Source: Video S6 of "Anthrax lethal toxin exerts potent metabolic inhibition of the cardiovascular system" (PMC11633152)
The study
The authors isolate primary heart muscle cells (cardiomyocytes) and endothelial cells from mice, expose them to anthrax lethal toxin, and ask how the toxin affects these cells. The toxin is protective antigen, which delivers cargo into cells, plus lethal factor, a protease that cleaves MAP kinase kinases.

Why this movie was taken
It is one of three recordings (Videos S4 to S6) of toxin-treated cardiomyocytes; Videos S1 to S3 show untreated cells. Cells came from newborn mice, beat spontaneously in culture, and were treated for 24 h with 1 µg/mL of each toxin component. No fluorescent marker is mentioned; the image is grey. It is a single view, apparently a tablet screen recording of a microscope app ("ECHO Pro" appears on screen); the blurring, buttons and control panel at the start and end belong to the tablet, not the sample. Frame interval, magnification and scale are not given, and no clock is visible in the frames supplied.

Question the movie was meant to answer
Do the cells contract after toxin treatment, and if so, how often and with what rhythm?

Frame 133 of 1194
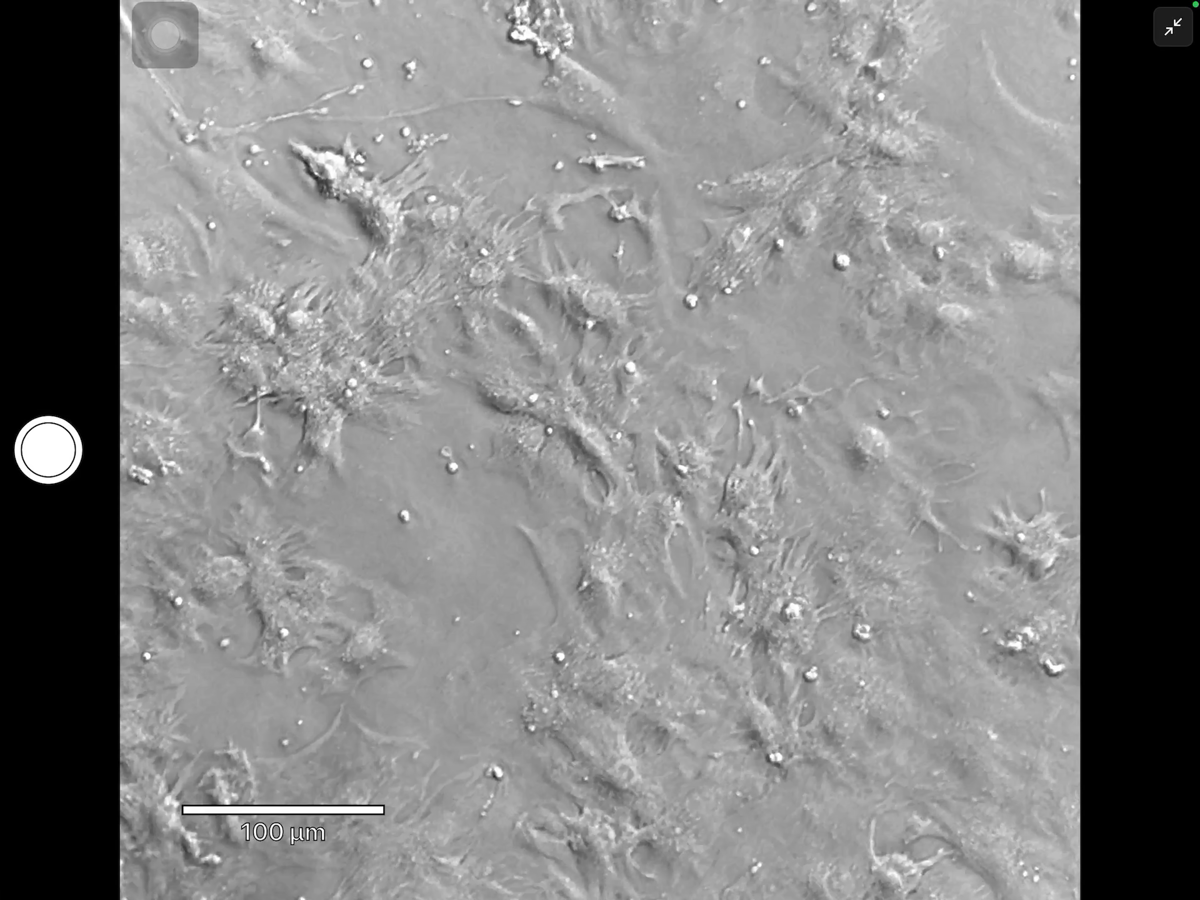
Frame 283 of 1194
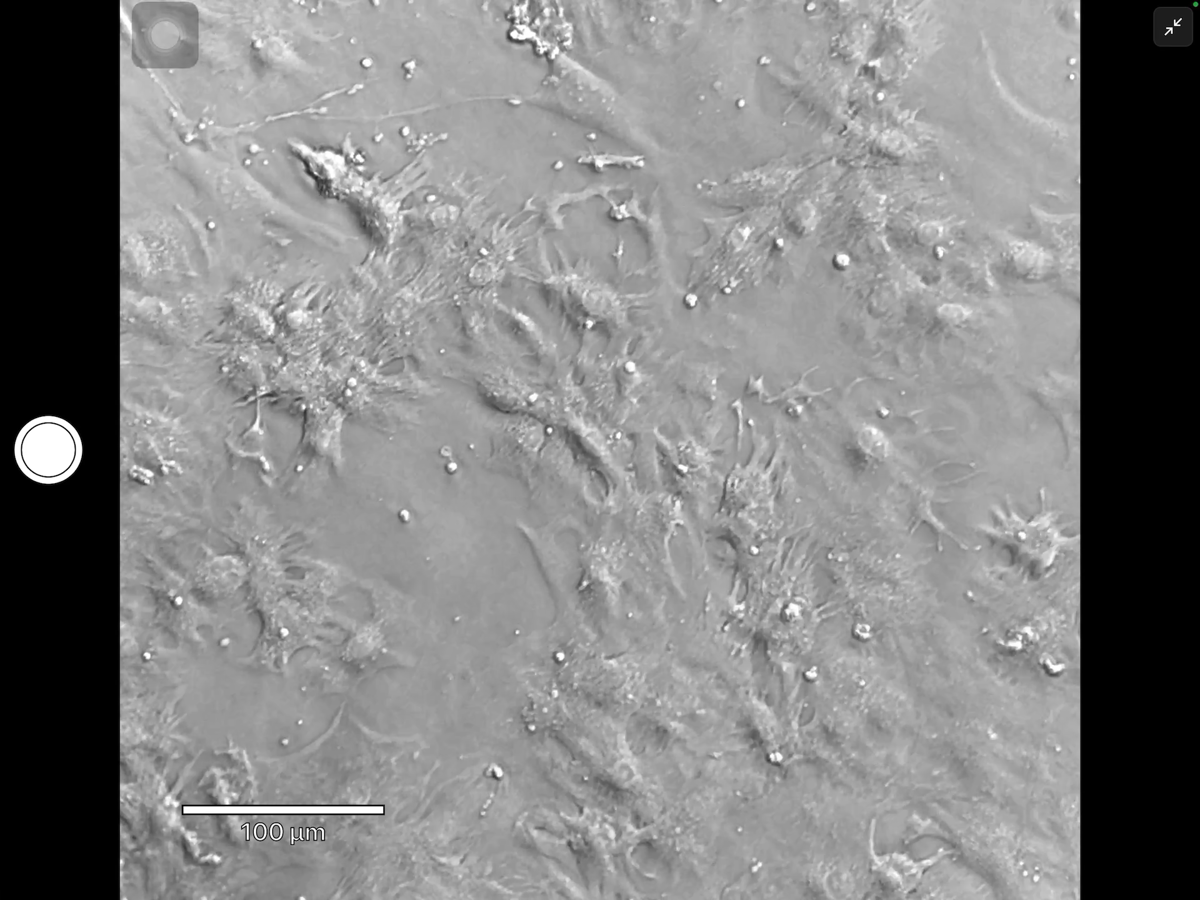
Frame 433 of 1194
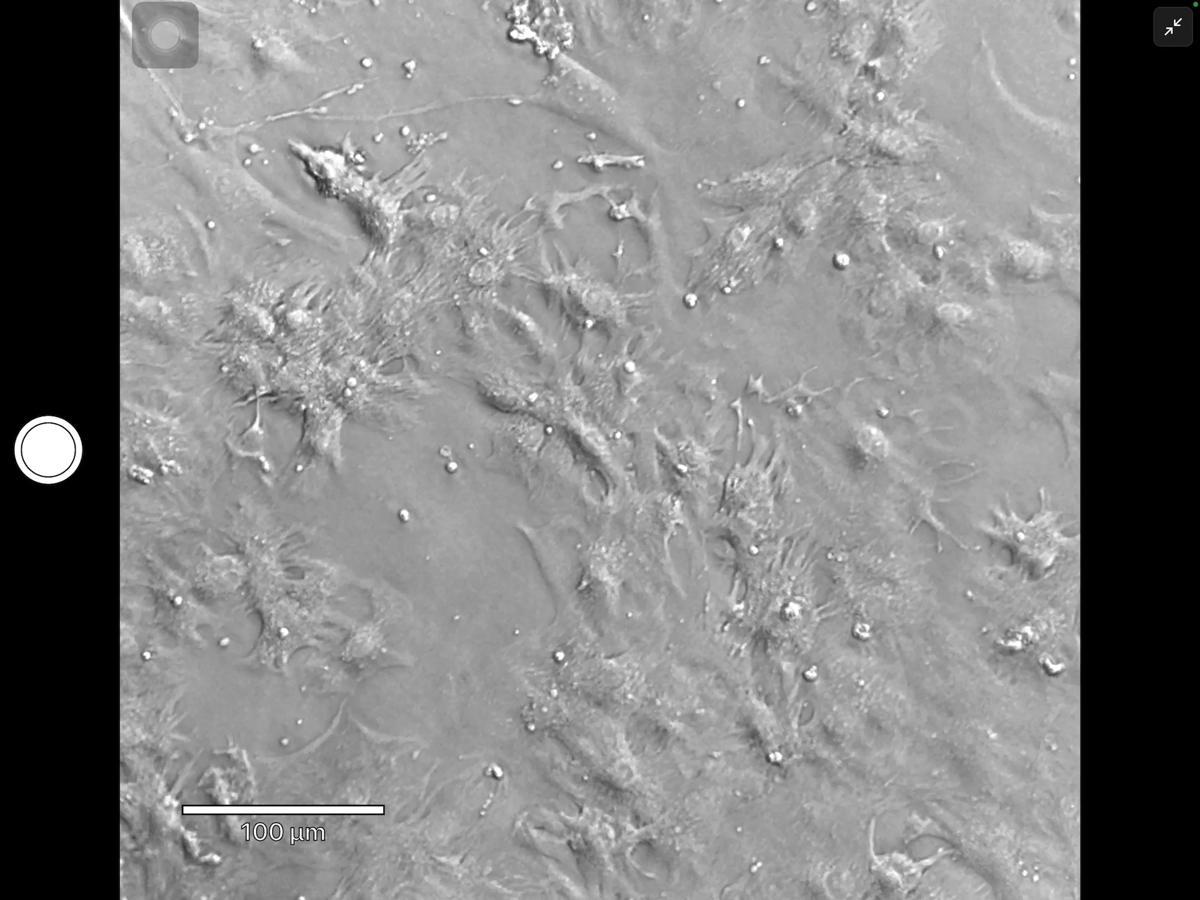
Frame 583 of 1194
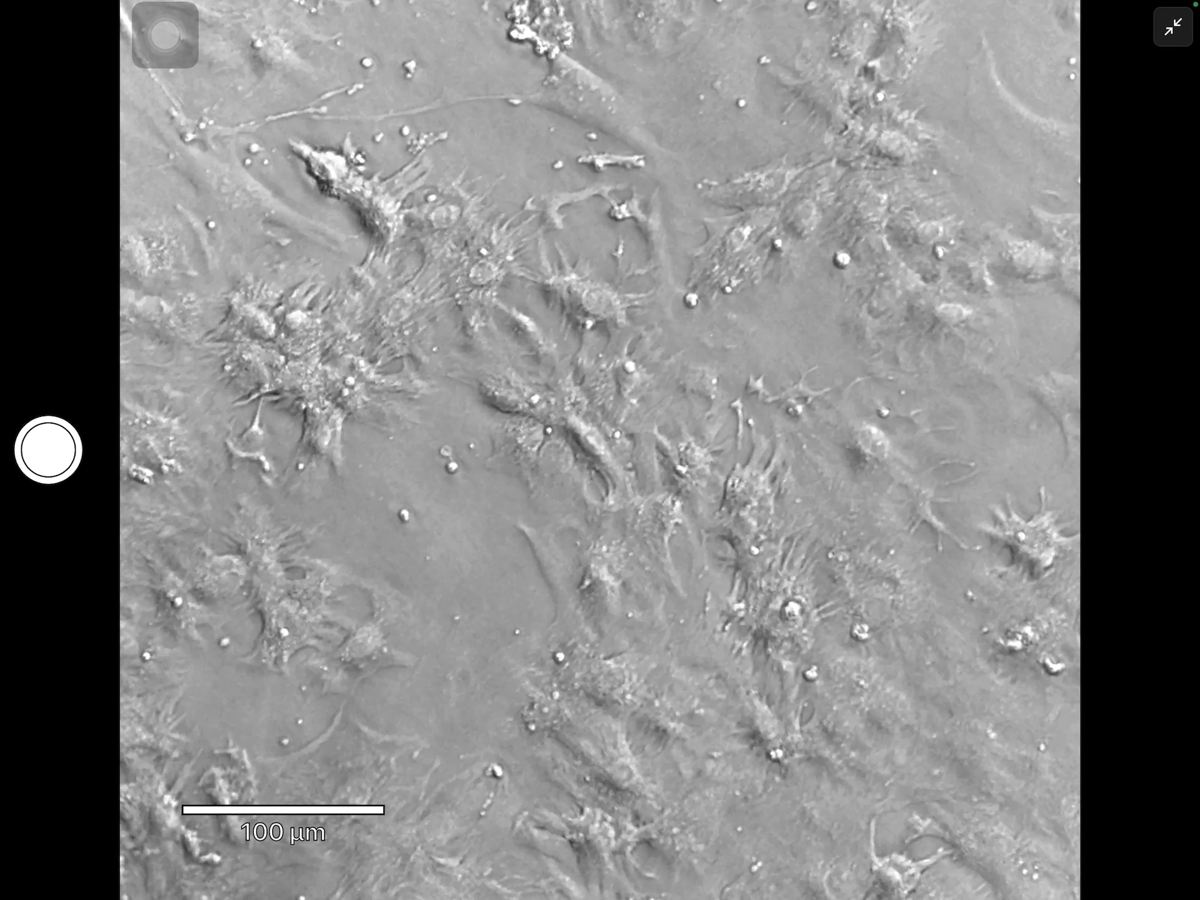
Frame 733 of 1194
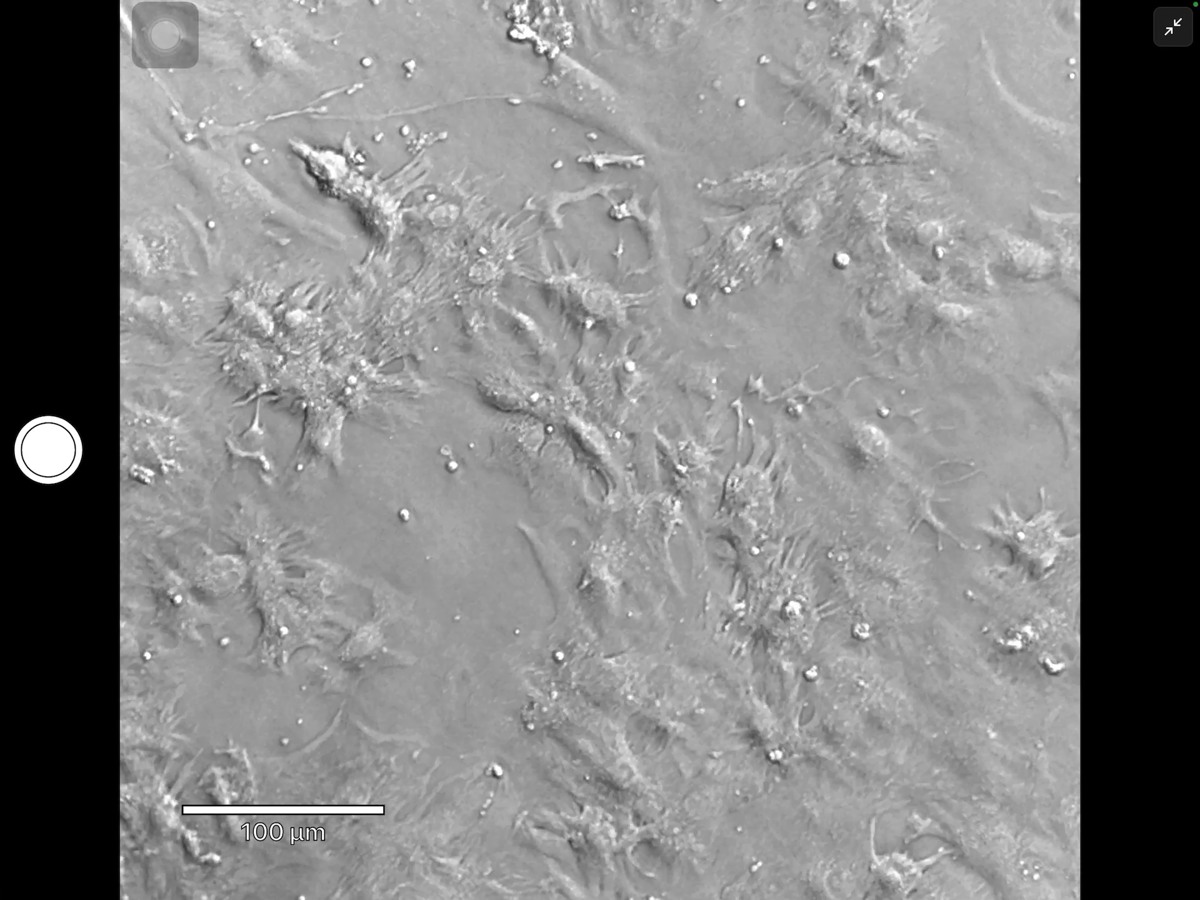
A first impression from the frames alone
Beating jumps from isolated beats to full rate without a gradual warm-up. Seen in frames (notes): shared beats come near frames 381 and 463, then at about 532, after which intervals are immediately about ten frames. No series of progressively shorter intervals is described. Established knowledge: a recovering automatic pacemaker often speeds up gradually, whereas re-entry or triggered activity can begin abruptly near its final rate. Inference: the rhythm may be switching between a quiet and an oscillating state, so the toxin (or the culture) may have altered what starts or sustains a run and not the intrinsic pacemaker rate. Treated Videos S4 and S5 are reported in the notes also to start a run late.

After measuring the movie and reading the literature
Toxin-treated heart cells switch abruptly into regular beating
In three of three films, toxin-treated mouse heart cells go from near-silence with one or two shared beats to regular beating in a single step, while three of three untreated films show beating throughout; what starts the run, and whether the toxin causes the silence, is untested.

First, what is missing. Nothing here tests cause: there is no voltage or calcium record, no inactive-toxin control, no pacing, and no known frame rate. The treated-control contrast is 3 of 3 against 0 of 3 films, Fisher p = 0.10.

Heart muscle cells from newborn mice, given lethal toxin for a day, are almost silent when this film starts. The field twitches once at frame 380 and once at 461, then at 530 begins an unbroken run. Intervals are 81.5, 68.7, 11.9, 10.1, 10.0, 9.9, 9.6, 9.1 frames, then about 10. The large change takes one step; about 23% shortening follows. The first reader saw this correctly.

The camera clock is a real hazard. In all three untreated films beat width and interval both double for about 100 early frames, and treated films show the same stretch. The opening silence is therefore overstated in frames. But beat width stays at 4.2-4.7 frames across the onset, and nothing shifts, refocuses or brightens, so the jump is real.

S4 repeats the pattern. S5 differs: a pair of beats, a gap, then a run with mild acceleration. The three untreated films beat throughout.

Is the run fast? I first said that two of three treated runs beat faster than controls. In frames they do, but 30 frames/s fits the paper's control rates and 15 frames/s fits its treated rates (Fig 2A), and beat width scales with interval in all films. A clock difference between films is not excluded, so I withdraw that claim.

The best reading is a switch between a quiet and an oscillating state. What makes it is open. All 12 regions join isolated and run beats within one sample, and activation order does not detectably change, but the timing is too coarse to tell a focus from re-entry. Exit block stays possible: the two long gaps are near whole multiples of the run interval, though two gaps prove nothing. In 12 of 31 blocks cells twitch alone during the silence, so local excitability remains. No main run is seen to stop, so repeated switching is inferred.

The paper reports irregular, less frequent beating and one rate per point, not this onset. Pauses between bursts of faster beats are known in untreated cultures (PMC4452796); lethal-toxin work on calcium used paced cells (PMC2954163). What is left as new is narrow: the beat-by-beat onset in three toxin-treated films.

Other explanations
1) Smooth pacemaker warm-up. Against: one-step change from 68.7 to 11.9 frames. For: 15-25% acceleration after the step in 3 of 3 treated films. As the whole account 0.08.
2) Recording artefact. Frame clock does vary, but constant beat width and no shift, focus or brightness change at onset exclude it for the jump. 0.03 for the jump; high for the length of the opening silence and open for between-film rates.
3) Exit block or a faster pacemaker that captures only now and then. Corrected from my first report: 81.5 and 68.7 divided by 10.0 are 8.15 and 6.87, and by 11.5 are 7.08 and 5.97, near whole numbers. Two intervals cannot test this, but it is not excluded. Against: in-view local twitches are only 1-2 per block and not at the run period. 0.25.
4) Re-entry. Activation order of isolated beats against run beats correlates 0.62, equal to the run's split-half 0.65, so no change of order is seen. But single-beat orders correlate only 0.28-0.56, most delays are under 0.3 frame, and contraction kinetics may set them. Not tested. 0.2.
5) Handling (cooling, movement, light) or choice of clip. Controls filmed similarly kept beating 3 of 3, but order and wells are unknown. Not testable. 0.25 as contributor.

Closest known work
Nearest: PMC4452796 (opened, passages): untreated neonatal rat monolayers with 'occasional pauses between bursts of faster beats', pauses over 3 s counted, re-entry also seen. Same kind of rhythm. New here: toxin-treated mouse cells, and beat-by-beat intervals across the onset in 3 films.
PMC9541716 (opened, passages): murine cultures with irregular intervals, short-interval sequences and a 6 s pause; no toxin, no onset analysis in the passages read.
PMC2954163 (opened, passages): lethal toxin weakens contraction and slows calcium decay in mouse cardiomyocytes, but paced at 0.5 Hz, so spontaneous rhythm is not seen.
PMC21500 (bursting calcium rotors, Bub 1998): tried, not in the open collection; known only as a reference title.

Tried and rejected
Frame-clock change, splice, shift, focus or brightness step as cause of the jump: rejected. Activation-wave or focal-source map: below sampling resolution. Local twitches as consistent trigger: rejected in the main film; one at 371 precedes the beat at 380, none precedes 461, one at 507 precedes 530 by 23 frames. Treated runs faster than controls: withdrawn as a claim after the 15 against 30 frames/s check. 'No common multiple' argument against exit block: withdrawn. Independent clock: no video file or timing metadata in the data folder.

